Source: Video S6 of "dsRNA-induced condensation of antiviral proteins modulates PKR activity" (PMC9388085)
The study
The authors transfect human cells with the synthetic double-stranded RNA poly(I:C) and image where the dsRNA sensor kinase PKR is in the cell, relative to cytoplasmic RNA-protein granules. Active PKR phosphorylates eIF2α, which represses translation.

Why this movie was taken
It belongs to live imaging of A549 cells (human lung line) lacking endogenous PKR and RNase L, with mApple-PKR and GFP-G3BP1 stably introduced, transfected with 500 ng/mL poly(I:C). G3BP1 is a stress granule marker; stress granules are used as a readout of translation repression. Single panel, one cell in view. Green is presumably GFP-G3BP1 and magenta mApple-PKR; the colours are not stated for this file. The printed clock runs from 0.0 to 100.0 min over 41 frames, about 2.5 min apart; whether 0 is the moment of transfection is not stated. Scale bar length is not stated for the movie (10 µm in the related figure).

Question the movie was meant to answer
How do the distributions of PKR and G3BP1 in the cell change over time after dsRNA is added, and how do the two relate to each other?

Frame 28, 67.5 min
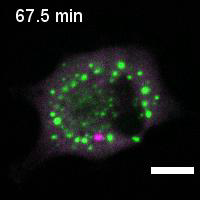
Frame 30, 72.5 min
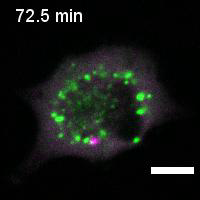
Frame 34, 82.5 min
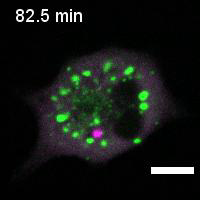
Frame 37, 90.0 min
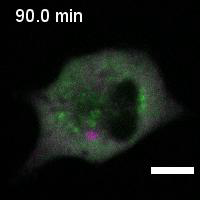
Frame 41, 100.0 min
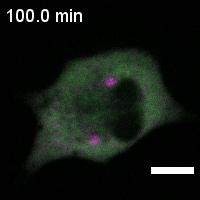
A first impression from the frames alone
Mature stress granules dissolve across the cell almost together. Frames: many large granules remain at 87.5 min; nearly all are gone at 90 min, big and small alike, while dissolved G3BP1 refills an intact cell outline. Granule growth and coarsening took more than 20 min. Inference: synchronous loss of granules of different sizes suggests a cell-wide threshold, such as falling eIF2α phosphorylation or resumed initiation pulling mRNA back into polysomes, rather than gradual shrinking of individual bodies. Established: GADD34-PP1 can dephosphorylate eIF2α; its role here is untested.

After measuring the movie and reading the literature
Stress granules dissolve together in one cell
In one human cell given synthetic double-stranded RNA, granules of stored RNA and protein that had lasted about half an hour melted back into the cell within about 5 to 7 minutes; the authors already report this and attribute it to a known recovery pathway, and in a second cell the same loss was staggered across the cell.

First, what could not be tested: nothing in this movie reports eIF2α phosphorylation, GADD34 or translation, and there is no z-stack. The cause is therefore inferred.

When double-stranded RNA activates PKR, translation stops and untranslated mRNA gathers with G3BP1 in stress granules. The first reader saw mature granules vanish almost together. They do: granule signal falls from 106,595 at 82.5 min to 75,134 at 87.5, 4,595 at 90 and 102 at 92.5 min. Meanwhile G3BP1 outside granules rises from 32 to 50 at a nearly constant cell mean. The material has returned to solution. Loss had already begun before 87.5 min, so the event takes about 5-7 min, against about 15 min of growth. Granule size did not predict loss consistently.

Dissolution was seen in 3 of 3 measured episodes, from two cells. Synchrony was not. In this cell the four quadrants reach half-loss within the same 2.5 min interval. In movie S7 they are spread over about 2.6 min in a first dissolution and 7.5 min in a second, and clearing from one side is visible. 'Almost together' thus holds for 1 of 3 episodes. A sharp cell-wide threshold is one possible reading of this cell, not a rule. Movies S4 and S5 end before dissolution; S8 and S9 lack the granule channel.

Could the PKR focus be the switch? Here it dims as granules dissolve, partly recovers and dims again, which leaves some room for that or for axial drift. In S7 it stays bright through the first dissolution and most of the second. I also asked whether granules near the focus last longest, as Fig. 5C hints. Some intervals correlate, but others do not, random reference points mostly do as well, and the quadrant order speaks against it.

The best explanation is GADD34-driven recovery of translation. The authors say so, and cite this very movie, Video S6, for PKR foci persisting while granules disassemble. Fig. 5B shows it; Figs 1 and 4 do not time it. The nearest other paper, PMC7008361, compared cells with and without GADD34 live and states that GADD34 promotes disassembly, but found these granules insensitive to ISRIB and argued for a further mechanism. A p-eIF2α threshold is thus plausible and incomplete.

The observation is real and already in the source. Only the minute-scale timing, and its variable spread in two cells, goes beyond what I read there.

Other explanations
(1) Granules leaving the plane: under 5%. Non-granule G3BP1 rises with steady cell mean and granules do not return in frames 38-41. Against my reading: no z-stack, and the PKR focus dims in the same frames (9,749 at frame 34; 7,604; 3,295 at 36; 3,512; 3,896; 7,140 at 39; 1,494; 2,753 at 41), so some axial movement is likely.
(2) Bleaching, display or splice artefact: under 2%; mean constant, frame differences 3.3-5.1 without a jump.
(3) Weakening of the PKR focus cuts the signal: about 8%. For: in the main movie the dimming coincides with dissolution. Against: the focus is still present afterwards, and in sm07 it stays at about 11,000-13,000 through the first dissolution and most of the second, falling to 9,203 at frame 41. PKR going inactive inside a persisting focus is proposed by the authors and cannot be separated from GADD34 here.
(4) Physical instability of coarsened granules: about 5%; no consistent size dependence.
(5) RNase L degrading granule RNA: excluded only by the stated genotype.

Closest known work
PMC9388085 (source; opened, passages and Discussion): same movie, same event, same GADD34 explanation; no minute-scale timing in what I read. PMC7008361 (opened, passages): nearest independent paper; live RNase L-KO cells assembling, disassembling and reassembling poly(I:C) SGs, with a GADD34-KO comparison; its movies and figure were not viewed; within-cell synchrony not described in the passages. PMC9086502 (opened, passages): PKR clusters persist under poly(I:C); no SG dissolution timing found. PMC3509664 (opened, passages): review citing Ruggieri 2012 on oscillating translation and SGs; primary paper not opened. PMC7673037 (search abstract only): hypoxia SGs dissolve typically by 15 min. Left as new: only the timing and its variable spatial spread in two cells.

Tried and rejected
Cell-wide synchrony as a general rule: failed in sm07, 0 of 2 episodes. Size-ordered loss: no consistent trend. Order by distance to the PKR focus: not better than random reference points except in one interval, and contradicted by quadrants. Loss of the PKR focus as trigger: not supported in sm07; in the main movie the dimming coincides, so it is weakened rather than excluded. The >80 px sums for sm07 in a check were contaminated by the scale bar and redone with masking.

